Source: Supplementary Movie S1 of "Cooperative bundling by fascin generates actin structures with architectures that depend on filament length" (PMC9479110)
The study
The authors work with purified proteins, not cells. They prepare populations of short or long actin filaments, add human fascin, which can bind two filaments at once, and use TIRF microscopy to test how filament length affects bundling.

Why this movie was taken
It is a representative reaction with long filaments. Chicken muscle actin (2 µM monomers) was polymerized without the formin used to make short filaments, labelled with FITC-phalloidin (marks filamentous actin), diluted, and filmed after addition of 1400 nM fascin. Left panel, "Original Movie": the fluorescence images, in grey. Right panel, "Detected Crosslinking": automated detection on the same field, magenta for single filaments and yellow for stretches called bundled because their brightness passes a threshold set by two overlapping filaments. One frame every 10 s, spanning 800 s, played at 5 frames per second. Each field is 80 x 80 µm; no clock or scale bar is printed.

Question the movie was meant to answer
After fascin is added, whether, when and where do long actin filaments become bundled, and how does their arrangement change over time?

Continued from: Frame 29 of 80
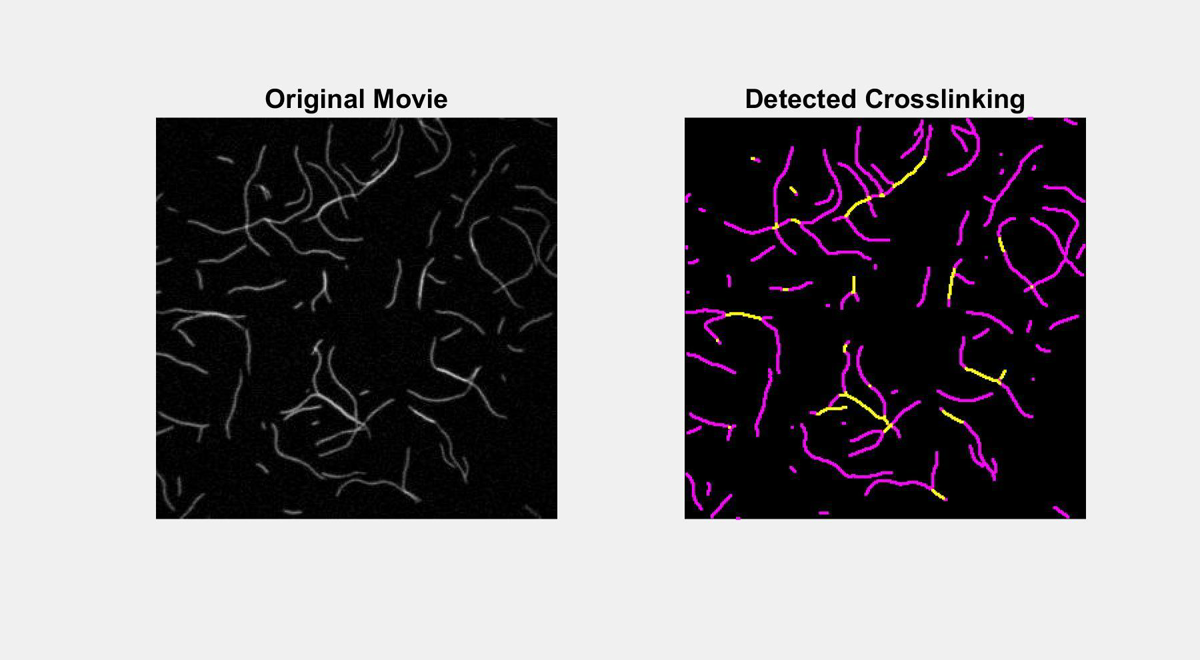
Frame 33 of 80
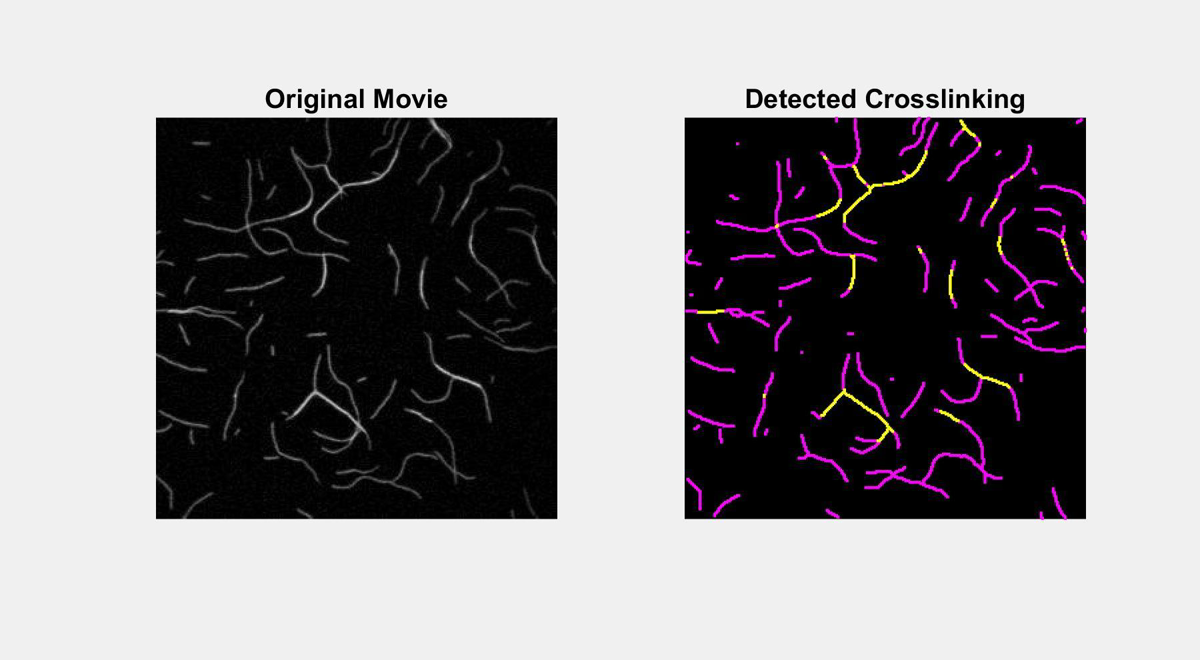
Forks are closing into bundles that then serve as arms of larger networks. In the lower central cluster, two loose left-hand filaments swing together and zip up to the vertex, so the roughly 12 µm pair now continues into a second bundled arm of about 7 µm. The corner between them stays sharp, probably because paired filaments are stiff and their other ends are held.

Near the top, the two stretches meet at a Y junction with three bundled arms, straighter than the curve they replaced. The upper-left chain reconnects to this group through a different filament and builds a 5–6 µm overlap lasting about 20 s. To the right of this group, at the top edge, two filaments that enclosed a narrow loop close into a bright pair of about 5–6 µm in the latest frame.

In the lower centre-right group, a short side branch folds onto its neighbour and pairing extends to roughly 10 µm. The small central Y closes into a rod of about 7 µm that attaches to a filament above, lets go, then touches it again.

Bundling remains reversible: the left overlap unzips, its long right arm detaches, and pairing reappears farther left.

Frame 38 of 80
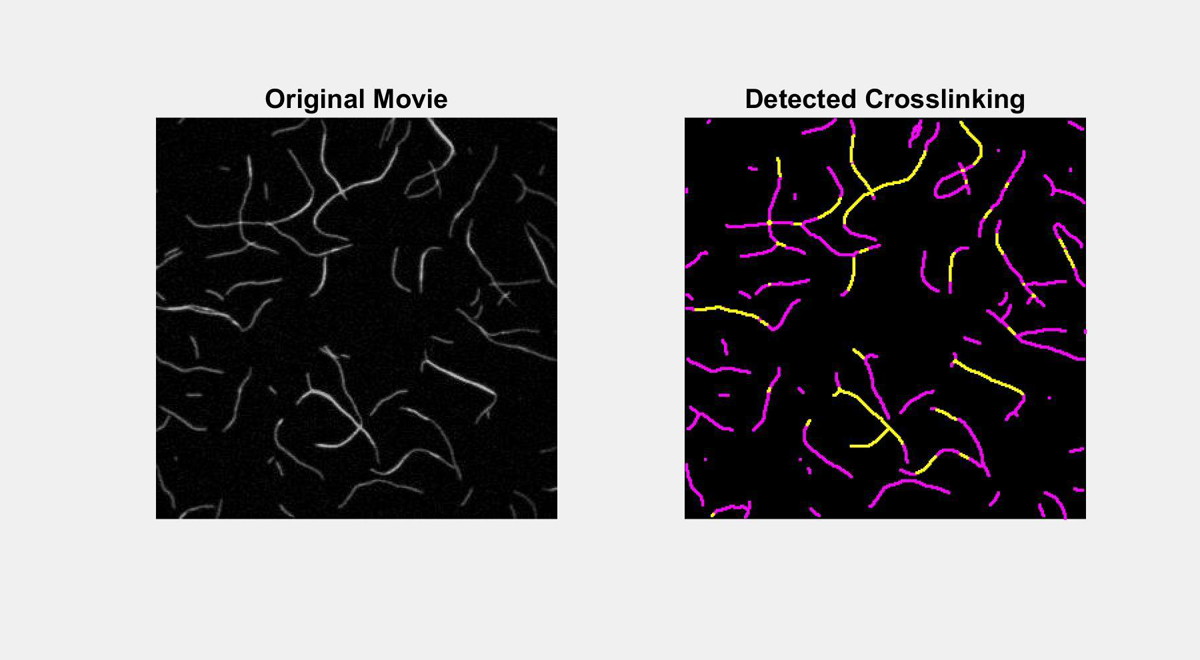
Zippering now lengthens and straightens pairs that already exist, as fascin binding near a fork draws in the loose ends; the bundled share of filament length climbs from about 17 to 26% in these 50 s, the steepest rise so far. In the lower centre-right group, the side branch detaches and the bent pair straightens over the first 20 s. It then takes in its upper end, leaving a nearly straight rod of about 15 µm; the added crosslinks probably stiffen it against bending. At the top junction, the upper-left arm zips outward from about 5 to 12 µm within about 30 s and stays closed, though it remains curved. The pair at the top edge lengthens to about 8 µm and persists.

In the lower central cluster, the paired backbone holds and a new arm of about 8 µm builds from its lower end. The left arm rounds off, shortens and disappears, so the stiff corner I proposed was not secure. The upper-left chain releases the top group's upper arm but keeps its own overlap; lower down, a filament hanging from the chain swings against the single-filament tail of the top group's lower arm, nearly closing a loop.

The small central rod persists, still touching the filament above. The left overlap opens into an eye, then closes over roughly 15 µm in the latest frame alone, so its stability is untested.

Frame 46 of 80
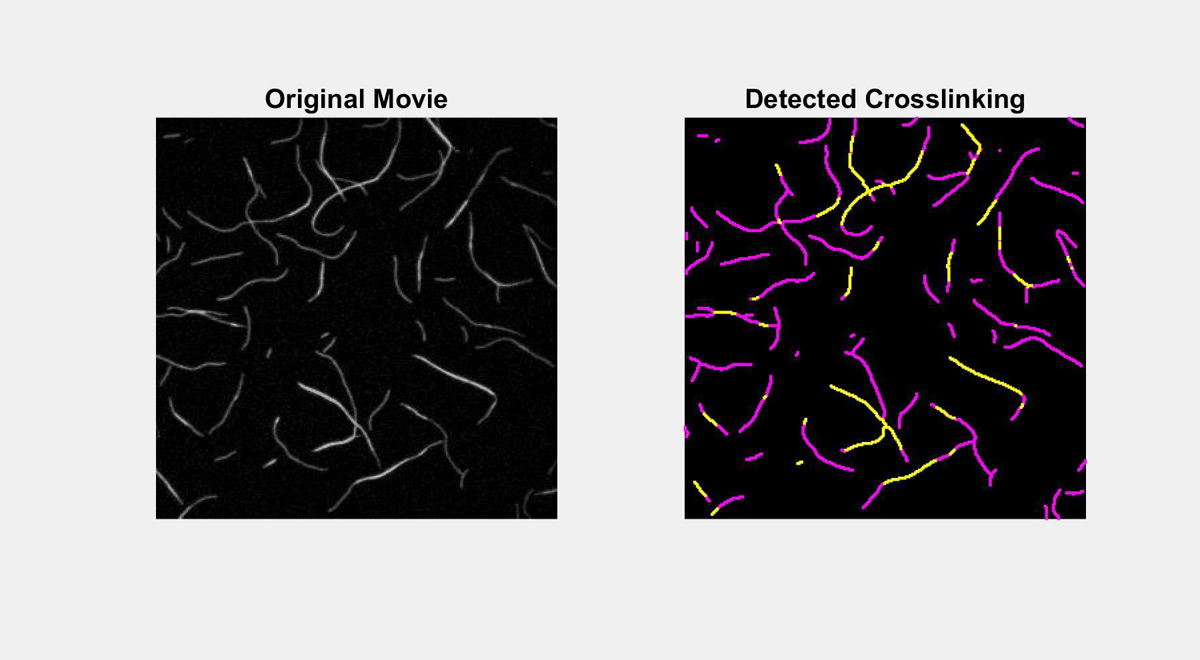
Bundles that share long stretches now persist while new pairs keep forming, probably because filaments held by many fascins cannot all let go at once. The centre-right rod stays about 15 µm long for the full 80 s. In the lower central cluster, the backbone and its new arm also hold, and the loose fork at the backbone's upper end closes. All three arms of the top junction stay paired. The single-filament tail beyond its lower arm touches the neighbouring filament on and off, then frees itself and curls into a hook, so flexibility shows mainly where pairing ends.

Below the cluster, two filaments touch, slide or swing into alignment within about 20 s, and then stay paired over roughly 11 µm with splayed ends. At upper right, another overlap lengthens from about 2 to 6 µm in the last frames.

The left overlap's 15 µm closure was only momentary: it opens an eye within 10 s and retains a shorter pair. The small central rod stays bright while its contact with the filament above comes and goes, showing that its internal pairing outlasts its end contact.

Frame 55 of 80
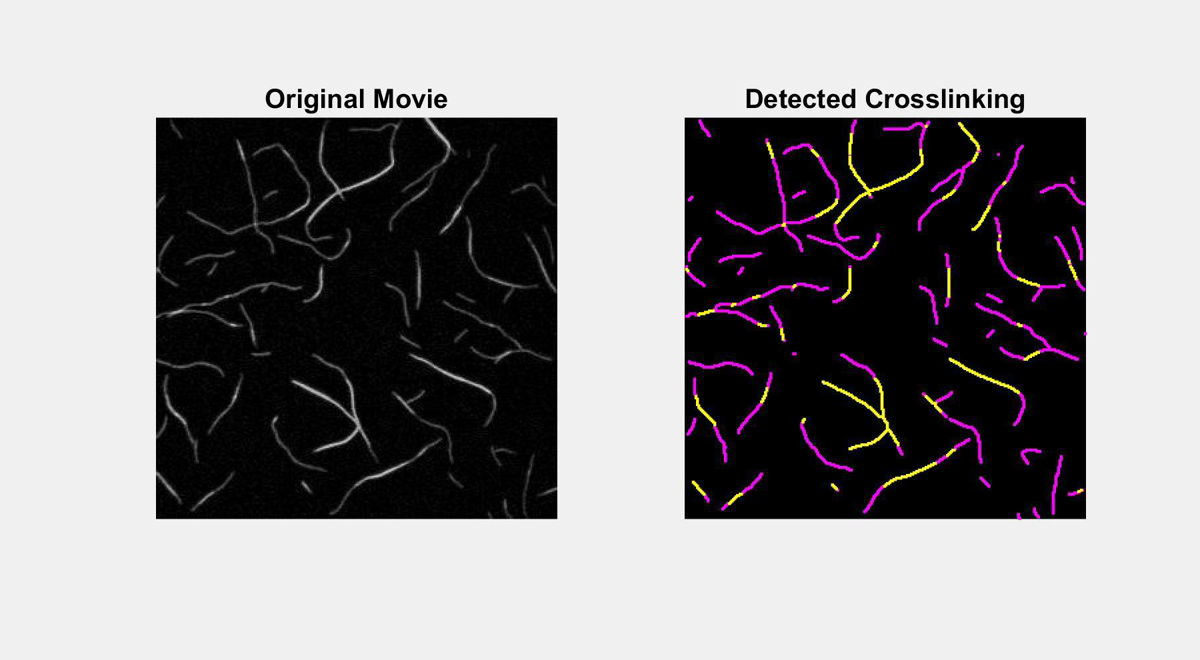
The stable bundles now hold for the whole 90 s while single filaments keep catching and releasing around them, as expected if rebinding along a long shared stretch outpaces the loss of individual fascins. The centre-right rod, the pair below the lower cluster and the small central rod all persist, although some outer contacts come and go.

The lower central cluster gains a further bundled arm. Its upper right filament, mostly single before, becomes paired upward from the junction over roughly 8–10 µm within about 50 s, passing through a small side fork that closes, and stays paired. The short filament that was loose beside it is probably the new partner, caught near the existing junction. To the left of the cluster, a 3–4 µm pair also lengthens to about 8–10 µm and holds, bent along its length.

At the top junction, the paired part of the lower arm straightens, while the single-filament tail beyond it stays bent. The upper-left filaments briefly close a loop, then reopen it.

The left overlap again changes partners: it splays into a Y as the filament above attaches, leaving only a short shared stem. The upper-right overlap holds at about 5–6 µm.

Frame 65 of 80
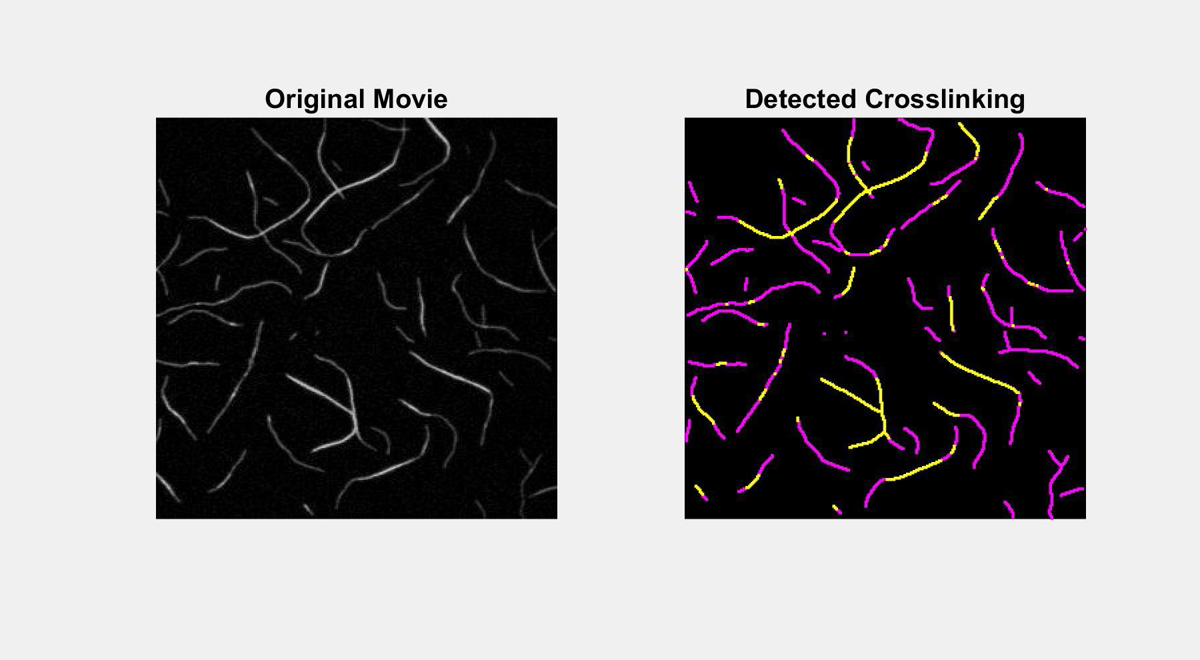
Existing networks now gain pairing, while the stable bundles hold for another 100 s. The upper-left chain shows it best: a filament arrives below its left arm and within 10 s is paired along about 9 µm with its tail still hanging free. Within another 10 s the tail swings up through the junction to meet the paired stretch on the right arm, giving roughly 20 µm of continuous pairing that lasts the final 40 s. Fascin bound along the first stretch probably holds the newcomer close enough to draw in its loose end, although this chain has reopened before.

The short pair below the centre-right rod also catches a newcomer: a short filament touches its side, lets go, returns at its tip and folds in within about 30 s. The stretch then brightens by about a quarter and later reaches nearly 6 µm, so it probably holds a third filament. At left, two filaments meet and straighten into one line of about 24 µm; short bright patches suggest a small fascin-held overlap, but end-to-end annealing is possible.

The rod, lower central cluster and top junction persist. The pair below the cluster keeps its contact while its right end bends upward, so it remains flexible. The left overlap has now separated, probably because too few crosslinks resisted its competing attachments.

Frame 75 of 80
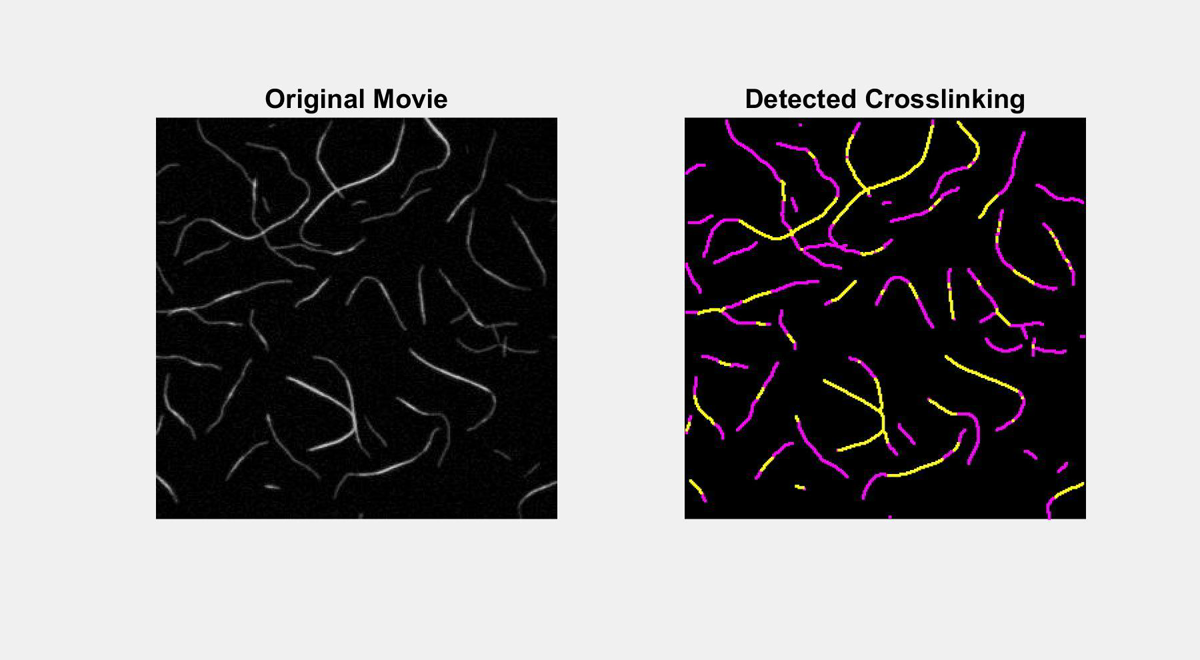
The long shared stretches keep holding for another 100 s, so the system has reached a mixed state: durable bundles among single filaments that still exchange contacts. The upper-left chain stays paired through its junction over roughly 20 µm, making it more secure than its earlier reopenings suggested. The lower cluster, top junction and centre-right rod also persist, although the rod's single-filament tail swings and bends, so flexibility remains where pairing ends.

New zippering continues at the left edge. The two filaments that had just separated there meet again and close into a Y whose shared stem reaches about 7–8 µm and remains for the last few frames, probably as fascin captures the stretch next to the fork. On the upper of the two, a short filament attaches, pivots as a side branch for about 40 s, then folds down within 10 s; the bright stretch of about 7 µm it leaves stays to the end, so one held contact was enough to bring it into alignment.

Looser links turn over. The 24 µm line at left separates into two pieces within about 20 s, so I probably overstated annealing; a weak overlap fits better, though severing is possible. Near the centre, a short filament is replaced by a longer arch, probably after a partner joins its end, with only patchy pairing.

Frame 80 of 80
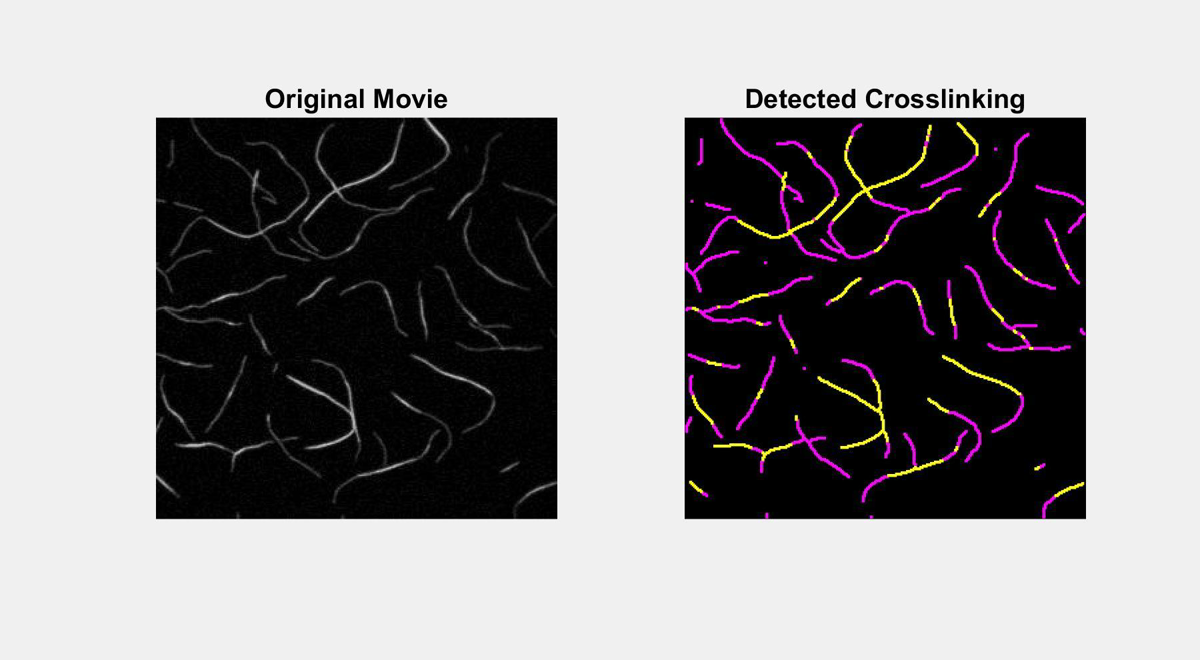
The system ends as a mixed state: long, multiply linked bundles hold while weaker overlaps keep turning over. The upper-left chain, top junction, lower central cluster and centre-right rod all keep their main paired stretches for the last 50 s, probably because many fascins share the load and a released one can rebind in place.

The left-edge Y is less secure than my last note implied: its fork moves back toward the edge, leaving only about 2–3 µm shared, the latest reopening of this filament pair. The stretch left by the folded short filament stays bright beside it. Near the top junction, a filament meets the curved one below within 10 s and the contact lasts, making a longer, mostly single-filament link. At lower left, a newly arrived filament joins a short one in the last 20 s; bundled signal spans roughly 10 µm in the final frame alone, so its stability is untested.

Long filaments therefore do bundle, but locally and slowly, mostly by zippering from contacts: after 800 s about 35% of the visible filament length is called bundled and many filaments remain single.

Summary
Fascin bundles actin by bridging two filaments that have met and aligned. At the start, the long filaments are mostly single and in many orientations. Over the first 120 s or so they diffuse, bend and touch, and most overlaps of a few micrometres fall apart within tens of seconds. More filaments also settle into view, raising visible length by about a third by 180–240 s. Around 150–180 s the first longer pairings appear: a left-edge Y closes into a rod that is soon lost, and the upper-left chain pairs over almost 15 µm. From about 180 to 250 s, paired stretches open into small eyes and often close again within 10–20 s. Between about 250 and 370 s, forks zip into the lower-cluster backbone, the top junction, several shorter pairs and a 15 µm rod at centre right, and the bundled share of filament length rises from about 7 to 26%. These mostly persist to 800 s. Later gains come by capture: around 590 s a newly arrived filament zips along the upper-left chain within 20 s, completing a lasting 20 µm stretch. Probably each fascin bound near a fork brings the next stretch within reach, and many bonds then share the load. Weaker contacts turn over throughout.

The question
The movie answers this partly. Long filaments do pair after fascin addition: bundled calls are mainly spots at contacts in frame 1 (about 5% of length), short and reversible stretches in frames 13–25 (about 5–9%), and long persistent ones in frames 46–80 (about 27% rising to 35–39%). Single filaments dim by roughly a third or more, probably from bleaching, so this rise does not come from overall brightening. Bundling starts mostly where filaments meet and spreads along them, turning scattered filaments into branched, locally paired networks with many single filaments left. When and where are therefore fairly clear. That fascin holds each overlap is inferred, because fascin is unlabelled, no fascin-free control is shown, and brightness cannot separate crosslinking from simple overlap. One movie with long filaments alone cannot show the effect of length.

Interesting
First, paired stretches open in the middle and heal while their flanks hold (frames 19–26). This could mean local fascin release under bending, with fast rebinding; moderately sure. Labelled fascin imaged at single-molecule level, at several concentrations, would test whether eyes form where fascin is lost.

Second, some filaments meet repeatedly yet do not stay paired, while others zip within tens of seconds. The left overlap zips and unzips from about frame 10, changes partners, parts near frame 65, re-forms a 7–8 µm stem by frame 75 and is opening again at frame 80. Fascin holds its two filaments parallel, with the same polarity (PMC10802278), so opposite polarity could block some pairs, though competing attachments could too; a guess. Marking barbed ends would show whether durable pairs are parallel.

Third, the lasting bundles stay thin, mostly two to three times the brightness of a single filament, often curved, and joined at angled junctions (frames 46 and 80), rather than merging into one straight, thick bundle. The network may be kinetically trapped by its own early links; moderately sure of the pattern, less of the cause. Longer filming, severing chosen arms by laser, or shortening filaments would test whether release allows coalescence.

